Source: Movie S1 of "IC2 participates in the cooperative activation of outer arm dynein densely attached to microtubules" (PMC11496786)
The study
The authors work with the green alga Chlamydomonas reinhardtii and a mutant called 214, isolated after UV mutagenesis. They study outer-arm dynein, a motor complex of cilia and flagella, and its intermediate chain IC2.

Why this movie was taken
It is one of a pair comparing the double mutant ida4; 214 (ida4 lacks some inner-arm dyneins) with the same double mutant transformed with the wild-type genomic IC2 gene. This file is most likely the untransformed double mutant, but this is not certain. Live cells are filmed by dark-field microscopy with a CCD video camera; the methods state 25°C and red-light illumination. There is no fluorescent marker; cells appear bright on a dark background by scattered light, and the colours report nothing specific. Single panel, 91 frames; the frame interval is not given. Printed scale bar 10 µm.

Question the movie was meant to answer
What do the cells and their flagella do in this strain, for comparison with the other strain of the pair?

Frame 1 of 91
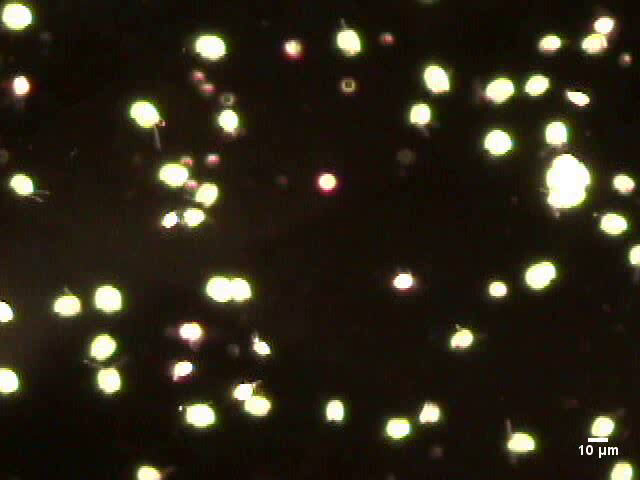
Each Chlamydomonas cell normally swims with two anterior flagella, whose 9+2 axonemes bend when dyneins slide neighbouring outer doublet microtubules past one another. Outer-arm dynein supplies much of the power and sets a high beat frequency, while the several inner-arm dyneins mainly shape the bend. IC2 belongs to the intermediate chain complex at the base of the outer arm; an IC2-null mutant lacks outer arms and an IC2 transgene restores their assembly (PMC4361367). The ida4 background removes inner-arm dyneins a, c and d (PMC11244163), so the flagella should depend more heavily on the outer arm, and a defect there should show up strongly. In earlier studies, losing the outer arms together with certain inner arms left flagella unable to beat. The pair of movies asks whether 214 cells in this background can still beat, and whether wild-type IC2 restores it. The paper's Movie S1 is captioned as the paralyzed double mutant, and its cells stay in place with flagella held nearly still, so swimming here would point to the IC2-transformed strain.

At this moment the cells are mostly separate, with one dense clump, and several carry thin flagella, faintly visible as lines projecting from the strongly scattering cell bodies. At least these cells have therefore built flagella, so any motility defect in them would not simply be absence of the organelle. Flagella not seen on other cells may be hidden by glare, out of focus or moving. A single frame cannot show whether any cell is swimming or beating.

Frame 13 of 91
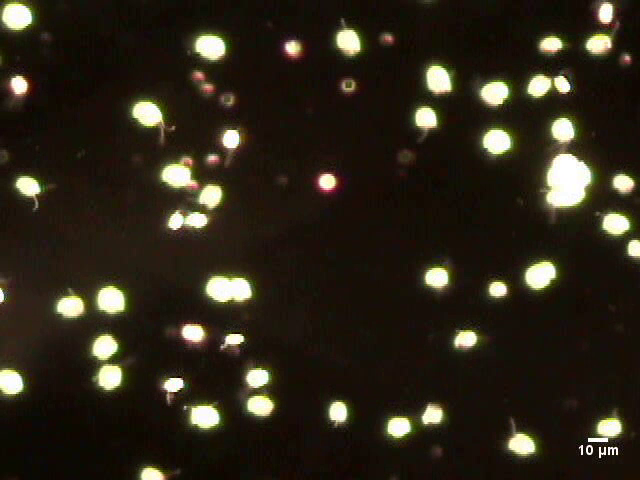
Some of these cells are swimming, so dyneins in at least their flagella still drive sliding. Several smaller-looking, separate cells travel about 9 to 17 µm, in diverging directions that a common flow would not produce. Where flagella are visible on these cells, they generally point along the path: one cell follows a curved course, and its flagella stay in front as its body turns. This fits the usual breaststroke-like beat, which pulls the cell forward. Surface gliding is unlikely, because the cells turn and some change focus as if moving in depth. Gliding is also driven by the intraflagellar transport motor and persists in paralyzed mutants (PMC3679542), yet the paralyzed double mutant of Movie S1 shows almost no travel.

Most larger cells stay almost in place, yet some bend their flagella: one near the edge goes from straight flagella to a curved hook. Such cells are probably stuck to the glass, or beat too weakly to move. Because the double mutant is reported as paralyzed, these swimmers are most probably ida4; 214 cells carrying the wild-type IC2 gene, in which outer-arm dynein has regained enough activity to propel an ida4 flagellum. The frames carry no strain label, so this is an inference. Without the frame interval, neither speed nor beat frequency can be judged.

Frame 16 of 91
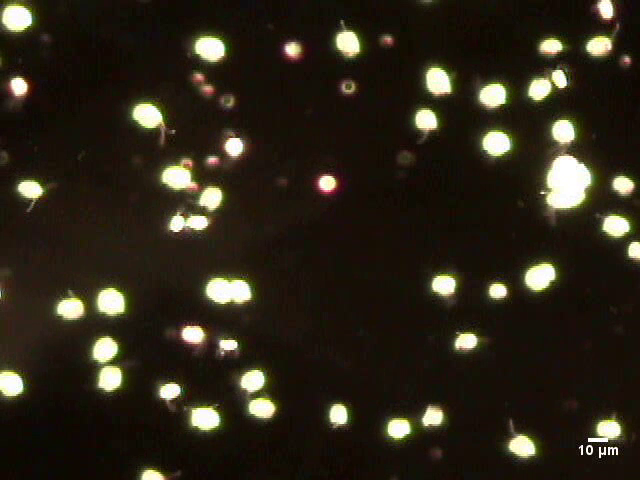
Flagella keep working in this subset of cells, in small, fairly even steps. Allowing for a slight shared drift, the swimmers advance about 2.5 to 5 µm in three frames, roughly 1 to 1.5 µm per frame, matching their earlier progress. They head in different directions, and one isolated cell curves along its path. Its scattering body looks about half as large again as at the start, probably because it has changed depth, so apparent size is a poor guide to which cells can swim.

The flagella of one swimmer look gathered, then extended, then gathered again, consistent with repeated bending, although a cell rolling as it swims would also show its beat plane alternately edge-on and face-on. The cell near the edge also opens its hooked flagellum into a straighter shape, so its dyneins probably bend the axoneme cyclically without moving the body far. By contrast, several stationary cells hold their visible flagella in nearly the same pose, suggesting stalled sliding or adhesion to the glass. If these are IC2-transformed cells, uneven recovery of outer-arm function or simple sticking could leave this mixture; the frames do not say which.

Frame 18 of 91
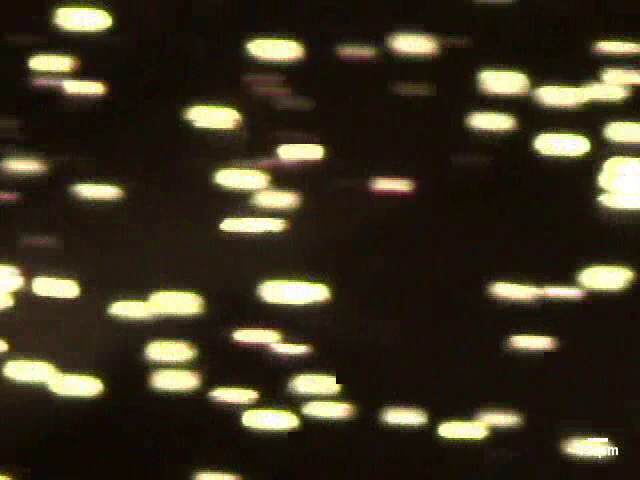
The cells did not suddenly speed up. The whole preparation was carried about 33 µm in one direction, mostly in the last frame, almost certainly because the stage was moved. Large stationary cells, the dense clump and faint debris all shift by nearly the same amount and smear into parallel streaks, which flagella-driven swimmers heading in different directions would not do. The stationary cells also keep their spacing, so they travel with the slide; this does not show that they are attached, because fluid in the chamber is carried along too and would take suspended cells with it.

With this common shift subtracted, a few cells still change position by roughly 2 to 3 µm relative to their neighbours over two frames. One closes slightly on the small cell beside it, after briefly showing a flagellum on the side toward which it is moving. That is close to the earlier swimming rate, so dynein-driven propulsion probably continues unchanged, although the blur makes these estimates rough. The smear now hides the flagella, so this moment gives no new evidence about beating.

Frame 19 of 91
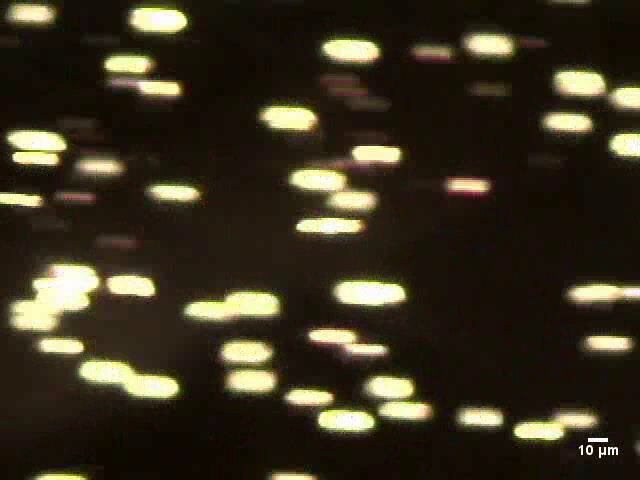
The cells show no clear change in behaviour. The whole preparation is carried about another 38 µm in the same direction, so the stage move continues. Nearly all the cells that can be followed, earlier swimmers included, shift together and keep their spacing to within about 1 µm. The first dense clump has left the field, and cells newly appearing at the trailing edge, including another cluster, were brought into view and did not swim in.

After subtracting that shift, a few cells are displaced by roughly 1 µm. This would match the earlier swimming rate, but it is close to the uncertainty from motion blur, so continued dynein-driven swimming is neither shown nor ruled out. Flagella are still too smeared to judge bending. Whether the non-swimmers are attached is better judged once the stage stops.

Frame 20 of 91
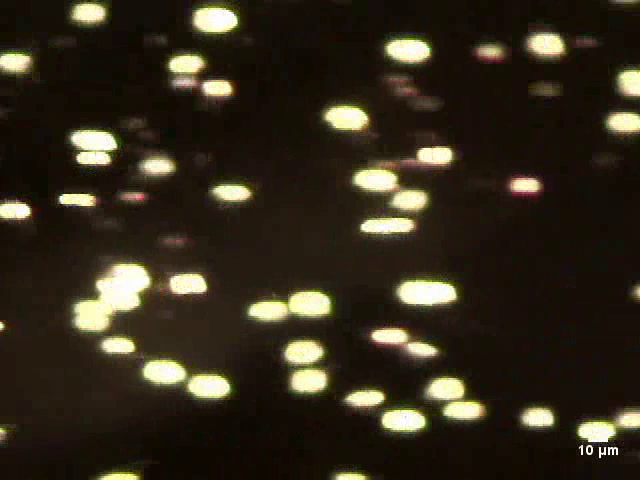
The cells show no clear change in motility. The stage move is slowing, carrying the whole preparation about 29 µm compared with 38 µm in the previous step, and the shorter smears let the cell bodies look rounder again. Cells throughout the field keep their spacing to within roughly 1 µm, including the close pairs, the newly arrived dense clump and the smaller cells.

The cell beside this clump shifts by about 1 µm relative to its neighbours. That is near the earlier swimming step, but also near the measurement error, so it does not establish that dynein is still propelling this cell. It does argue against any cell making a fast dash of many micrometres at this moment.

A faint line projects from one of two touching cells and may be a flagellum, but its bending cannot be followed. Stalled, adherent and slowly beating cells therefore still cannot be told apart.

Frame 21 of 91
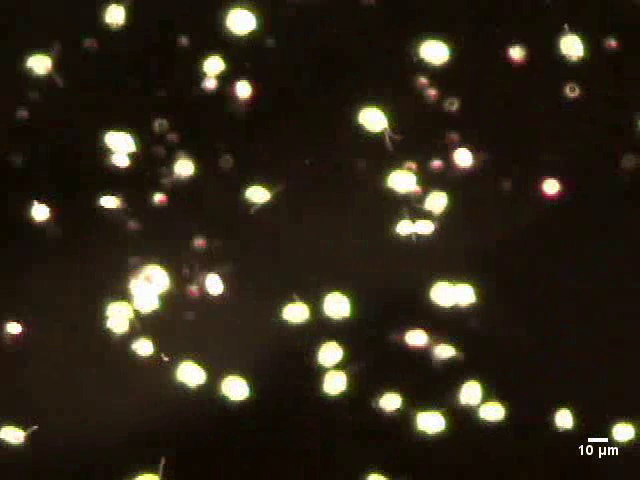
Several cells again show their flagella as the stage move slows or stops, so these cells came through the transport with the organelles still attached. The preparation shifts about 14 µm, down from 29 µm, and the bodies no longer smear. One large cell projects two flagella from the same end, while others hold one or two thin, straight or gently curved flagella out from the body. Because flagella were hidden by blur in the previous frame, these poses cannot show whether dynein is bending them or the axonemes are stalled.

Most cells keep their spacing to within about 1 µm. One small cell advances roughly 3 µm beyond the common shift, and the smaller member of a close pair falls behind its partner by nearly 2 µm. Both are probably swimming, since displacement by the stage or general flow should carry neighbours similarly, but residual smear makes the distances approximate. The mixture of motile and nearly stationary cells therefore probably persists, unlike the near-complete immobility of the paralyzed double mutant in Movie S1.

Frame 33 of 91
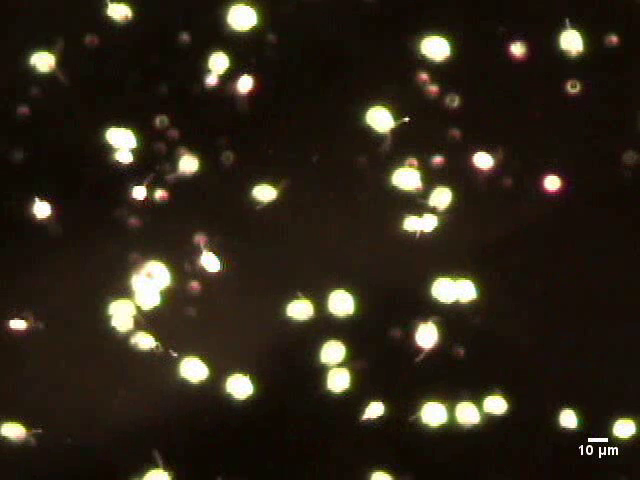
Several cells keep swimming now that the stage has nearly stopped, so the dynein-driven propulsion blurred by the move continues. Corrected for a residual drift of about 2 µm, about six advance 9 to 14 µm in different directions over 12 frames, mostly 0.8 to 1.2 µm per frame. The fastest, above the dense clump, covers nearly 2 µm per frame and then stops abruptly when it reaches a small round body, its flagella still held out, so contact probably halts it. Where flagella are clear, they often lead the body, as in a forward, breaststroke-type beat. One swimmer comes to overlap its neighbour, probably a collision or crossing at different depths.

The large cell with two flagella shows bending directly: they lie close together, then one swings out sideways, hooks and straightens over successive samples while the body moves only about 3 µm. This orderly change suggests a slow, weakly propulsive stroke. A fast beat is unlikely to hide behind it, because the exposure fills more than a third of each frame interval and would smear such a flagellum rather than freeze it. Most large cells still move less than about 3 µm, so adhesion or weak beating is now better supported than coincidental carriage with the fluid.

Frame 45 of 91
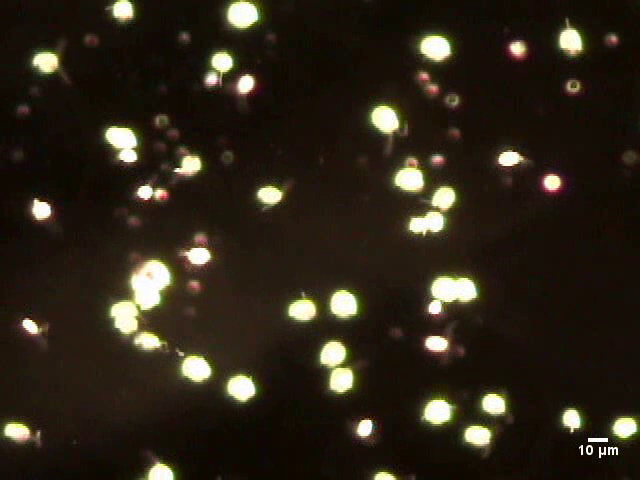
Cells continue to propel themselves with their flagella, and a large cell now does so too. It leaves its neighbours, covering about 12 µm with its flagella visible in front by the end, so size does not separate swimmers from non-swimmers. The two overlapping cells separate: the smaller travels about 11 µm away, while its partner moves about 6 µm and swings its flagella round to another side. They therefore collided or crossed without sticking together. Another swimmer covers about 13 µm, at a rate similar to before, while the fast swimmer that met the small round body stays beside it throughout, flagella extended.

Many weakly motile cells creep 1 to 3 µm in much the same direction while specks on the glass stay put, probably in a slow flow. Some of these cells are therefore not firmly stuck, which weakens adhesion as a general explanation. One holds two splayed flagella almost unchanged as it creeps, as expected if dynein-driven bending is weak or stalled, whereas the large two-flagellum cell folds one flagellum back along its body, where it is lost in the glare, with little advance. The dense clump and some large cells stay fixed and may be attached.

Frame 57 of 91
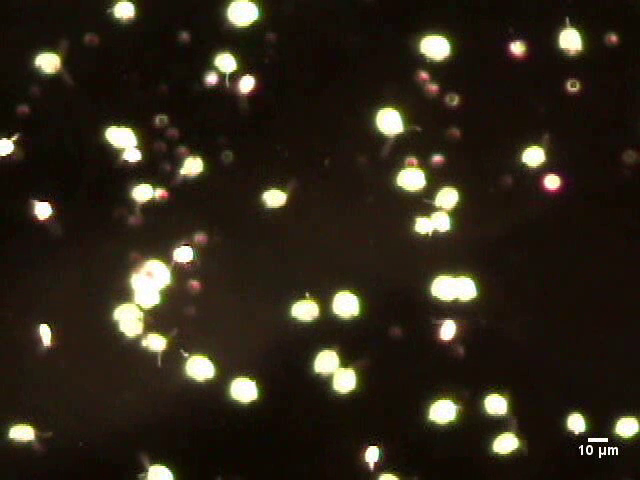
The flagella still propel and now visibly steer individual cells. The cell below the touching pair advances about 9 µm while its long axis turns by nearly a right angle. Its visible flagellum sweeps round steadily in the same direction, so much of that sweep is the whole cell rotating rather than a bending stroke. Unequal force from the two flagella probably drives the turn, since drift would not rotate this cell alone. This also cautions that some earlier "swinging" flagella may have been carried round by turning bodies. The swimmer stopped beside the small round body reorients too: its flagella, long held out on one side, now project from the opposite side.

Elsewhere, swimmers cover about 11 to 14 µm, roughly 1 µm per frame as before, including one of the larger cells. Another closes about 9 µm on the dense clump until its flagella reach it. One large cell moves about 6 µm against the slow flow, past a neighbour that barely moves. A small cell slips over or under the touching pair and is lost in its glare.

The large two-flagellum cell again shifts one flagellum while advancing only 2 to 3 µm, consistent with bending that yields little thrust.

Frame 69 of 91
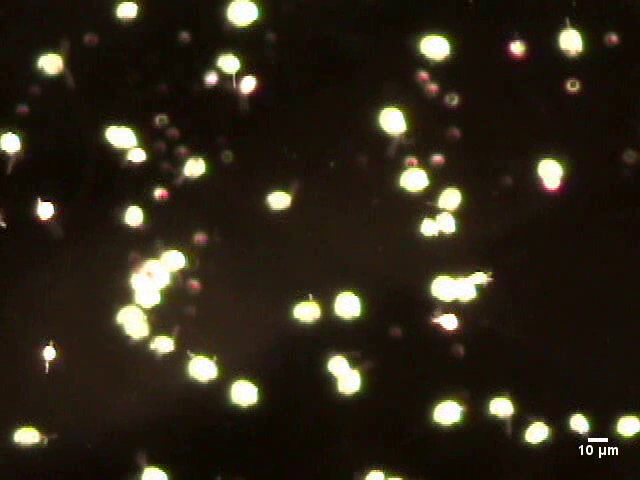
The flagella keep pulling these cells steadily through encounters with others, and some encounters end in arrest. The swimmer approaching the dense clump closes the last gap and comes to rest against it, its flagellum bent along the clump's surface before contact. The swimmer that had stopped beside the small round body, now turned round, pulls away again and travels about 13 µm, so its halt was reversible and not a loss of beating. The small cell lost behind the touching pair emerges on its far side with its flagella leading, so it passed over or under them without being trapped. The small cell below the pair moves only about 4 µm while its body turns by nearly a right angle; its flagella extend, gather toward the body and reach out again, not simply following that turn, so repeated bending joins the rotation.

A larger cell leaves its neighbour, covering about 16 µm in small, even steps, only 1 to 2 µm of it possibly slow flow. Others travel 9 to 10 µm in different directions, one swimmer comes to overlap a stationary round body, and most large cells still barely move.

If the frames are real-time video at about 30 per second, which is not stated, 1 µm per frame means roughly 30 µm/s. Published wild types swim at about 120 to 160 µm/s, and mutants without outer arms still reach 53 to 58 µm/s (PMC5349678, PMC4361367, PMC11656769), so either these cells are slow or the assumed frame rate is wrong; dynein output cannot be judged from this.

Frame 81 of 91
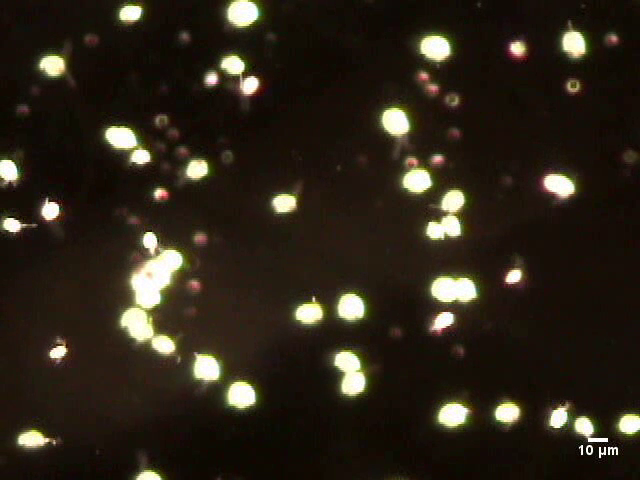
The flagella of a subset of cells keep delivering steady thrust, while most large cells still fail to convert theirs into travel. The cell above the dense clump, which had earlier stopped and restarted, swims about 15 µm toward it in small, even steps, its body appearing slimmer and its flagella leading, so it is freely motile. The small cell that passed the touching pair gains about 17 µm, and two others cover 13 to 14 µm, with flagella in front when visible. Another passes across the round body it had overlapped and begins to emerge on the far side. Their headings differ, so the slow flow, which carries weak cells only 1 to 2 µm, cannot explain them.

Other cells bend or turn without much progress. The cell just below the clump barely moves, yet its visible flagellum switches from one side to the other as its body tilts, and the small cell below the touching pair reorients nearly in place. Uneven or poorly coordinated strokes, or partial adhesion, could explain this. A large cell still holds two splayed flagella almost unchanged, consistent with stalled sliding.

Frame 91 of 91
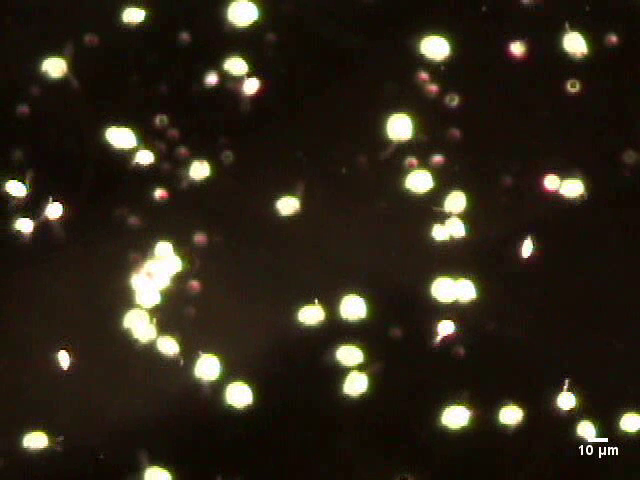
Flagellar motility stays uneven to the end of the movie. The small swimmer beyond the touching pair gains about 16 µm, its flagella first reaching ahead and then lost against the body, and two others advance about 10 µm, where the slow flow carries weak cells only 1 to 2 µm. The cell that swam toward the dense clump reaches its edge within a few frames and then nearly stops, so contact rather than loss of beating probably halts it; it is the second swimmer to end there. The swimmer that had overlapped the round body moves clear on the far side, leaving that body where it was.

The small cell below the touching pair drops about 4 µm while its flagella draw in and extend again, and the large two-flagellum cell swings its flagella to one side with little advance, fitting inefficient bending. Another large cell keeps two splayed flagella nearly fixed.

Some cells thus swim throughout, whereas the double mutant in Movie S1 is paralyzed, so these are most probably the IC2-transformed cells, with motility restored in at least a subset. The non-swimmers may be stuck or incompletely rescued, and how complete the recovery is cannot be judged without the frame interval and ida4 alone.

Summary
*Chlamydomonas* swims when dyneins slide the doublet microtubules of its two flagella, bending them into strokes that pull the cell forward. Many cells here carry visible flagella from frame 1, so any weak motility is not simply absence of the organelle. From frames 1 to 16, a subset swims in diverging directions at about 1 to 1.5 µm per frame, while most large cells hardly move. Around frames 17 to 21, a stage move carries the whole preparation, and hidden flagella reappear as it slows. From frames 21 to 91, about four to six cells at a time continue at about 1 µm per frame, usually with flagella leading, beyond a slow flow that carries weaker cells. Some turn nearly in place, re-pose flagella with little advance, or hold them almost fixed. One swimmer passes the touching pair (frames 45 to 69) and another crosses a round body (about 61 to 91). Two end at the dense clump (about frames 62 to 66 and 83 to 85), the second after stopping beside a small body and restarting. The population stays mixed, with no clear overall gain or loss of motility.

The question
The movie shows that these cells have flagella, that some swim forward in different directions (frames 1 to 16 and 21 to 91), and that many others make little progress. Movie S1, captioned as the paralyzed double mutant, gives the comparison: its cells also bear flagella but hold them nearly still and show almost no net travel. This file is therefore most probably the ida4; 214 strain transformed with wild-type IC2, and the pair then shows that IC2 restores beating and swimming in at least a subset of cells. That fits a loss of outer-arm function through IC2 in 214, which the ida4 background makes severe. The strain is inferred, since no frame is labelled. Without the frame interval and ida4 alone, true speed and the completeness of rescue are unknown; why most cells barely travel, whether adhesion or incomplete rescue, is not shown.

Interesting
1. One swimmer halts at a small round body (frames 32 to about 55), its flagella shift to the opposite side, and it swims off to the dense clump (frames 59 to 83). The stop and restart are clear. Contact or brief flagellar adhesion may have held it, and a change in beating may have freed it; the cause is a guess. Its apparent size changes more than twofold on the way, as does that of other swimmers to a lesser degree, probably with depth and orientation, so an apparent excess of small swimmers is not reliable. High-speed imaging on non-stick glass, with several focal planes, would test both points.

2. The small cell below the touching pair reorients repeatedly with little net travel (frames 45 to 91). Its two flagella may deliver unequal force, or one may be partly stuck. The turning is clear, the cause speculative. High-speed imaging of both flagella, with ida4 as control, would test it.

3. A large cell keeps two splayed flagella almost unchanged (frames 21 to 91) while creeping with neighbours, much as the paralyzed cells of Movie S1 do. Sliding may be stalled, perhaps from incomplete rescue, though adhesion is possible; a fast beat would probably blur the flagella. Confidence is low to moderate. Measuring IC2 in single cells, and ATP reactivation of demembranated cells, would help distinguish these.

